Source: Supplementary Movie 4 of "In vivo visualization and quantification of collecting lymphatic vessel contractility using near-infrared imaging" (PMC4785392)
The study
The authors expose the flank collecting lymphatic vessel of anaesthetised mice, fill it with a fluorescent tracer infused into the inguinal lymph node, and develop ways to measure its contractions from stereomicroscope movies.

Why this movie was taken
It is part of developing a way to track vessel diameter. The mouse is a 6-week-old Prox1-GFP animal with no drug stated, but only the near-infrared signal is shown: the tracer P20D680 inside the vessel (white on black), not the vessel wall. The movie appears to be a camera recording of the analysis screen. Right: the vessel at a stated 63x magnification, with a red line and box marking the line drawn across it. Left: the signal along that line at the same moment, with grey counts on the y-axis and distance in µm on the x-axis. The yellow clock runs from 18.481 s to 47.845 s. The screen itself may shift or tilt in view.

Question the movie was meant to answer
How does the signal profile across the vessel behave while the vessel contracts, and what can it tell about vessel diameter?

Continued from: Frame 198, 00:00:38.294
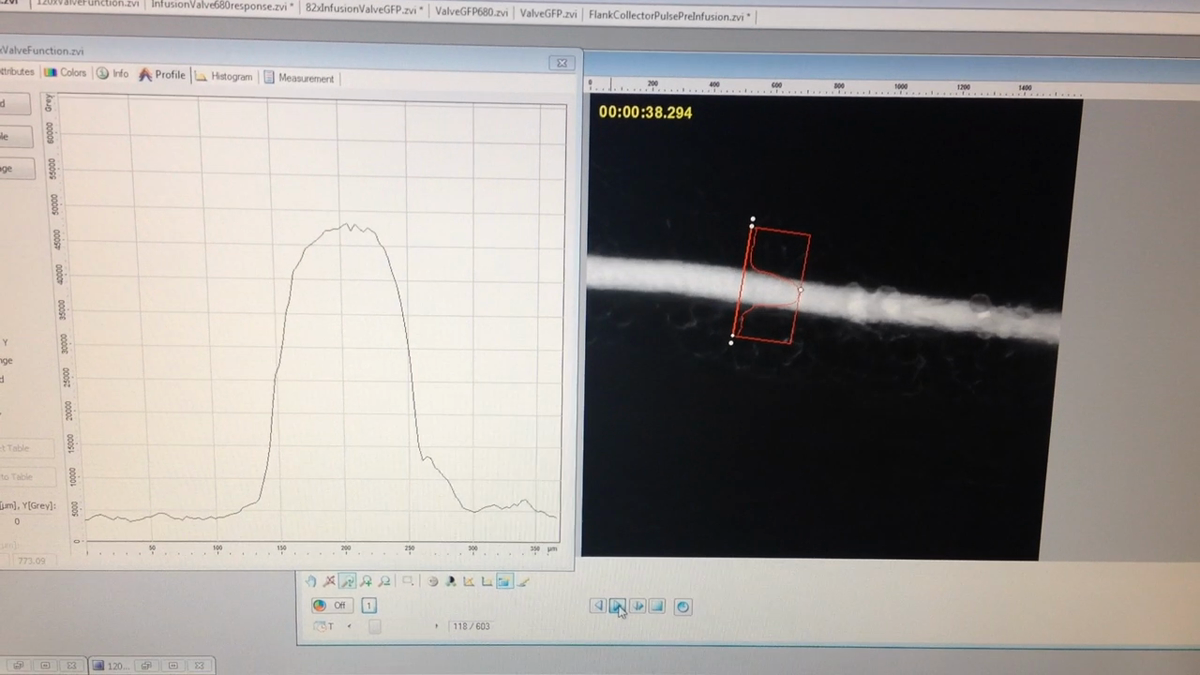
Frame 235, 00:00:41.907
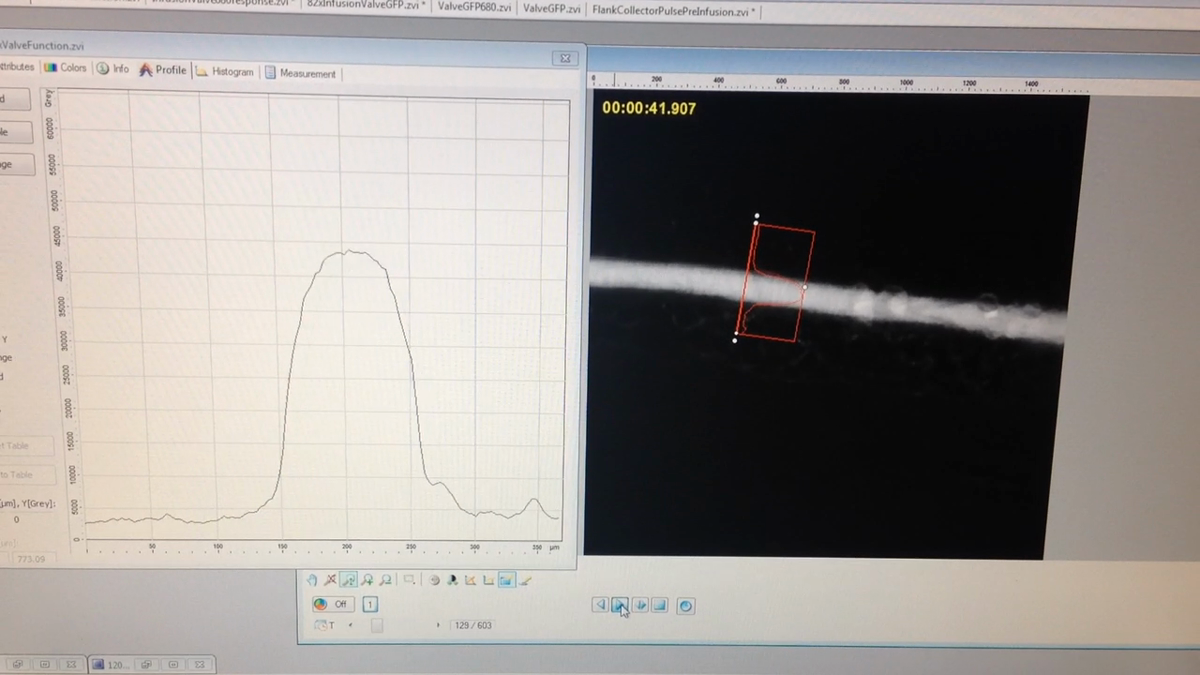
The third contraction bottoms out and the lymphatic muscle begins to relax. At the measuring line the lymph column narrows to about 81 µm at half height by roughly 39.2 s, holds there for well over a second, then widens from about 41 s to reach 96 µm, so lymph has only started to refill the segment. Relaxation begins about 8 s after the last one.

The stroke is 144 to 81 µm, about 44% of width, or nearly 70% of cross-section if round. That equals the second beat (139 to 77) and exceeds the first (134 to 82, 39%), while all three end near 77-82 µm. Stretch within limits strengthens contraction in other collectors (PMC12148206), but the extra filling here is too small, and the beats too few, to show it. The similar contracted size more likely reflects similar muscle shortening each time.

The peak falls to about 40,000 counts before recovering to 43,600, so width still reads the beat better. No midline seam is visible while the lumen is narrow. Two brief sideways jumps of about 8 µm, near 39.5 and 41.7 s, probably mark breaths. The adipocyte outlines almost vanish at the narrowest phase, though a small bump near 345 µm then shows.

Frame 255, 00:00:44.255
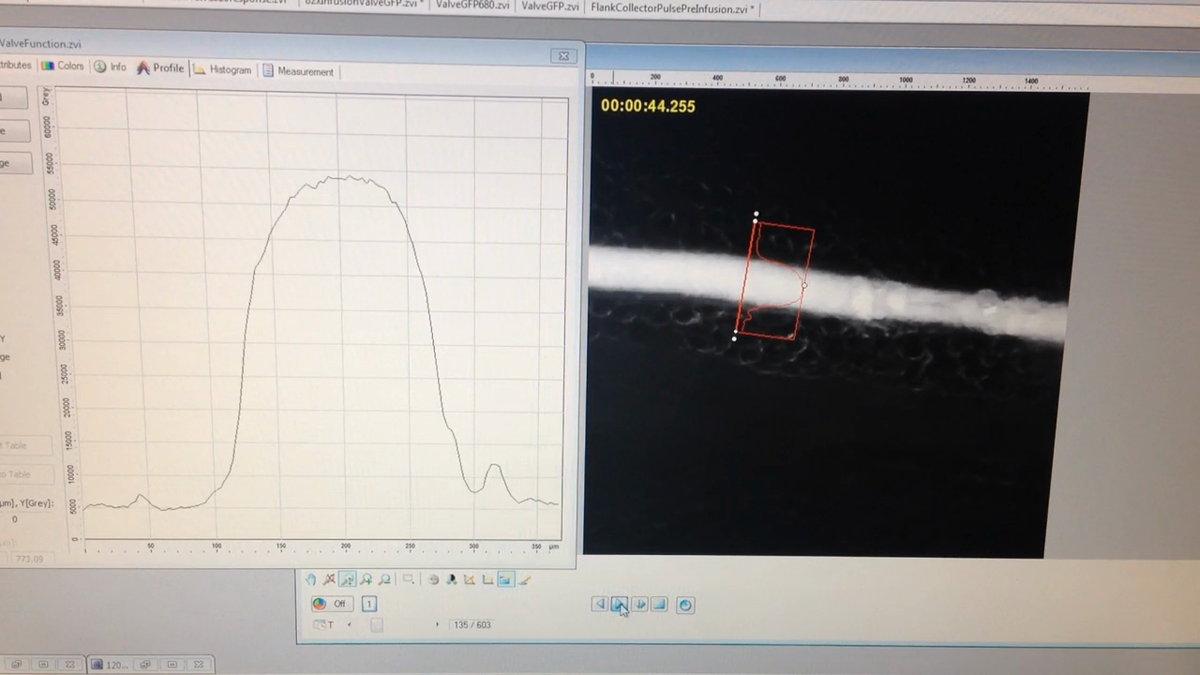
The lymphatic muscle continues its third relaxation as lymph refills the segment. At the measuring line the lymph column widens from about 96 to 142 µm at half height, more than doubling its cross-section if round. Filling is steady and has not stopped, and no fourth contraction has begun. The segment has thus nearly regained its previous 144 µm, so that larger filling was not a one-beat event. The cause is open: more lymph delivered across the valve, or lower resting muscle tone.

The vessel beyond the valve region fills first by about a second at half-filling, a longer lead than before. The midline seam returns from about 43.2 s while the measured segment is still widening, so the leaflets probably come close together before its contraction, narrowing rather than ending the inflow.

The peak climbs only from about 43,600 to 54,000 counts, nearly matching the last filled dome. The edge away from the fat moves out by about 30 µm, the other by about 16.

The adipocyte peak near 315 µm emerges while a separate bump near 345 µm fades. Scattered vessel light alone should brighten both, so beat-linked tissue motion or focus must contribute.

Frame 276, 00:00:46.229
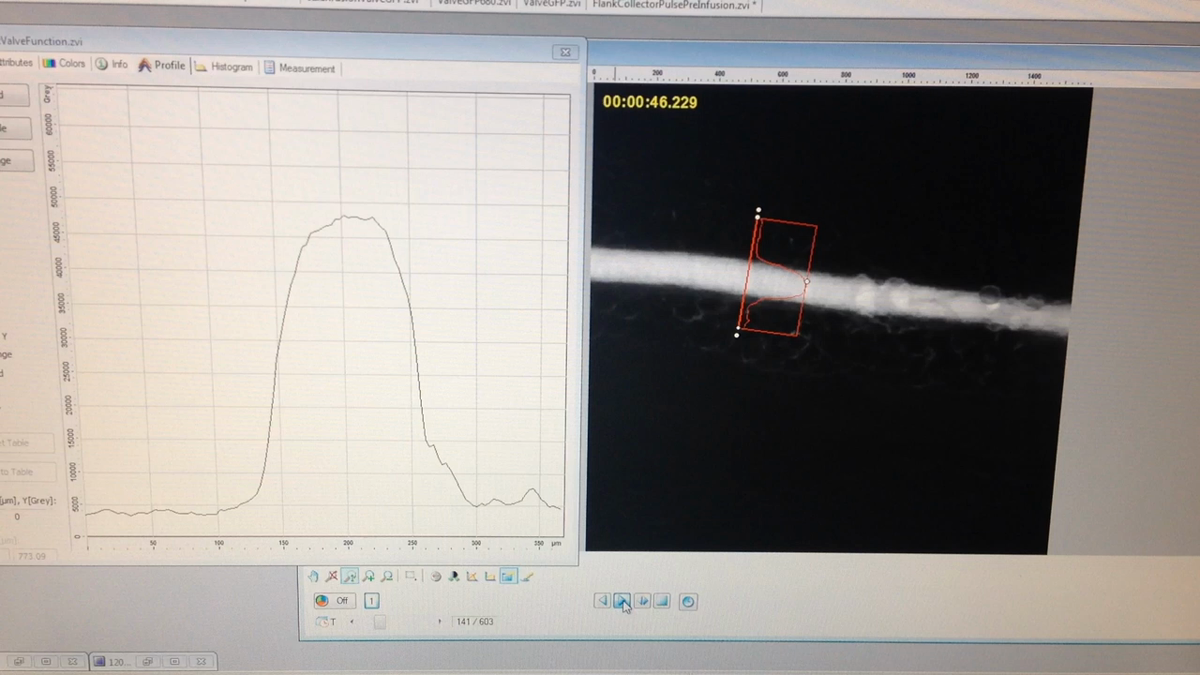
The segment tops up and the lymphatic muscle then starts a fourth contraction. The lymph column widens from about 142 to 152 µm at half height by 44.9 s, the largest filling so far, with a peak near 55,400 counts. From about 45.1 s it narrows to 107 µm, losing half its cross-section if round, and is still narrowing. Onset comes about 8 s after the third, so the beat stays at roughly seven to eight per minute. Successively larger fillings (134, 139, 144, 152 µm) have not clearly quickened it. Beyond the valve the vessel reaches only about 130 µm, less than in earlier beats, so the extra filling is local to the measured side.

That far part again narrows first, by about 0.3 s. The midline seam is at its most distinct near 45.6 s, early in the squeeze, and is weaker at the end, as in earlier beats: probably leaflets pressed together as the downstream segment pushes back.

The peak falls to about 48,000 counts, only 13% against 30% in width. That pairing nearly repeats the third contraction at mid-squeeze, supporting stable tracer. The 315 µm peak fades as a 345-350 µm bump emerges, reversing the exchange seen during filling, and a low shoulder near 265-285 µm remains.

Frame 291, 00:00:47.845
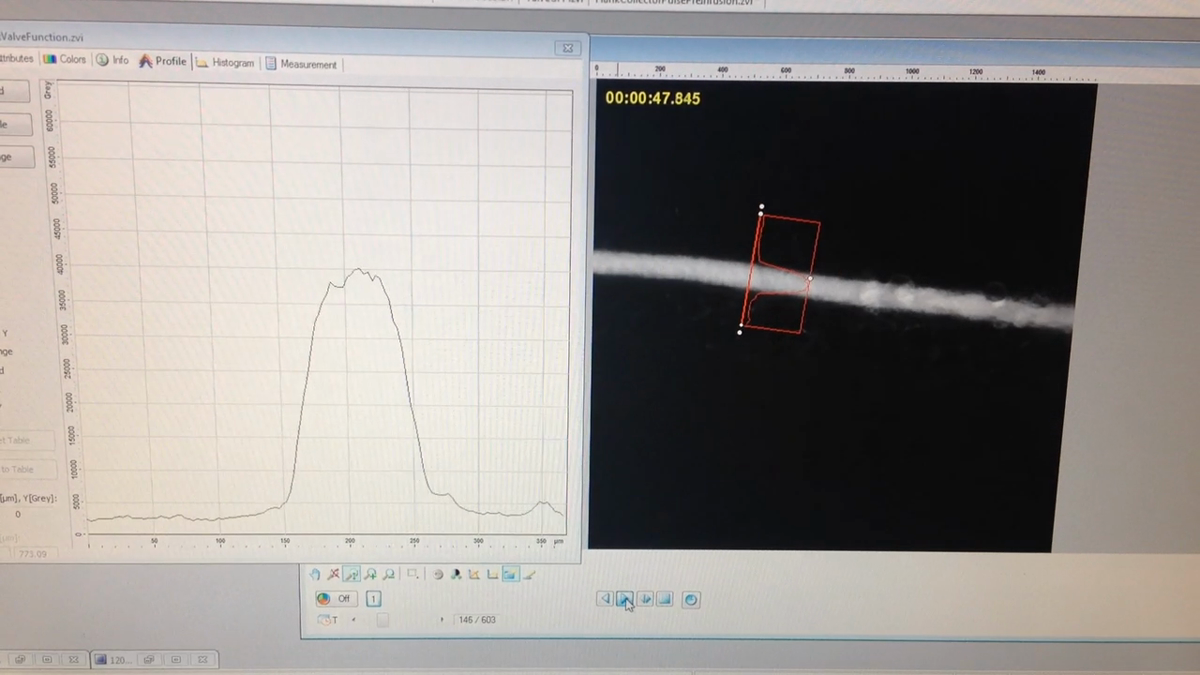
The lymphatic muscle carries its fourth contraction to about the same small size as before. At the measuring line the lymph column narrows from about 107 to 80 µm at half height, slowing after roughly 46.9 s. The lumen stays open, and relaxation is not seen, so 80 µm may not be the final minimum.

From its 152 µm filling, the segment has narrowed about 47%, losing over 70% of its cross-section if round. All four beats converge on 77-82 µm although filling ranged from 134 to 152, so stroke here varies mainly with filling. Probably the shortened muscle and compressed wall limit further narrowing.

The midline seam has gone by about 46.8 s, again before the lumen is narrowest, so its absence cannot tell an open valve from one hidden in thin lymph.

The peak falls from about 48,000 to 40,000 counts, leaving width the stronger gauge throughout. The crown becomes jagged, perhaps from wall folding, uneven tracer or noise, so tracking the edges is safer than tracking the peak. The low shoulder, the bump near 350 µm and the background all weaken, restoring some weight to scattered vessel light.

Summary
The flank collecting lymphatic works as a rhythmic muscular pump. In collectors generally, wall pacemaking and calcium entry drive each squeeze, valves direct the flow, and the relaxed segment refills; here only the tracer-filled lumen is visible. The movie opens during refilling, at about 102 µm width at half height. Four contractions begin near 21, 29.3, 37.1 and 45.2 s, about 7-8 per minute, with almost no resting pause at full size. The lumen narrows from 134 to 82, 139 to 77, 144 to 81 and 152 to 80 µm; the movie ends during the fourth squeeze. Filling therefore rises by about 13% while contracted size stays similar, and stroke goes from 39% to 47% of width. Each squeeze takes about 2 s and refilling about 3 s. The lumen never closes. Farther along, a dark midline seam appears late in each filling or at the turn to contraction, is clearest early in the squeeze and then vanishes: probably a two-leaflet valve closing. The vessel beyond it fills and narrows slightly earlier than the measured segment. Pressure, muscle calcium and flow itself are not shown.

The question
Partly answered. The profile is a dome that narrows and drops with contraction, then widens and rises with filling, so brightness and diameter move together (correlation 0.97 across all frames), as 29.1 s (139 µm, 53,400 counts) and 47.845 s (80 µm, 40,000) show. Brightness can therefore follow the beat, but it compresses it: above background, height changes by about a third while width nearly doubles, less than expected if height followed the depth of a round lumen. Similar widths gave similar heights in every beat, and within about 4% during filling and emptying (18.481, 34.977, 38.294 s), arguing against large tracer changes. Tracking both edges at half height is the better gauge of relative diameter. Absolute diameter is not validated: the wall is unseen, half height underestimates a round lumen, and fat-side shoulders mislead low thresholds.

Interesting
First, the vessel does not beat as one. Beyond the valve region, nearly 1 mm from the measuring line, it reaches half-narrowing about 0.3-0.6 s before the measured segment in all four beats, and half-filling 0.6-1.0 s before it in all three refillings. Conduction at the 8-10 mm/s reported in healthy collectors (PMC7600536) would need only about 0.1 s, so separate timing of two segments, or pressure passed across the valve, is more likely. Confidence is fairly good for the order, moderate for its size because images are 0.33 s apart. Faster imaging with muscle calcium on both sides of the valve would test it.

Second, the seam sits where the companion Prox1-GFP movie, apparently of the same stretch, shows a valve whose tips point toward the measured side, which would make the measured segment downstream. Confidence is moderate. Recording the wall and tracer together would show whether the seam is the closed leaflets and whether it reopens when it vanishes.

Third, filling grows at the line while the part beyond the valve reaches slightly less each beat (about 138 falling to 130 µm). Lymph may be shifting downstream, or tone falling locally; a general rise in inflow explains it less well. Four beats are few, and overlying cells disturb the far measurement. Longer recordings with pressure measured on each side of the valve would decide.

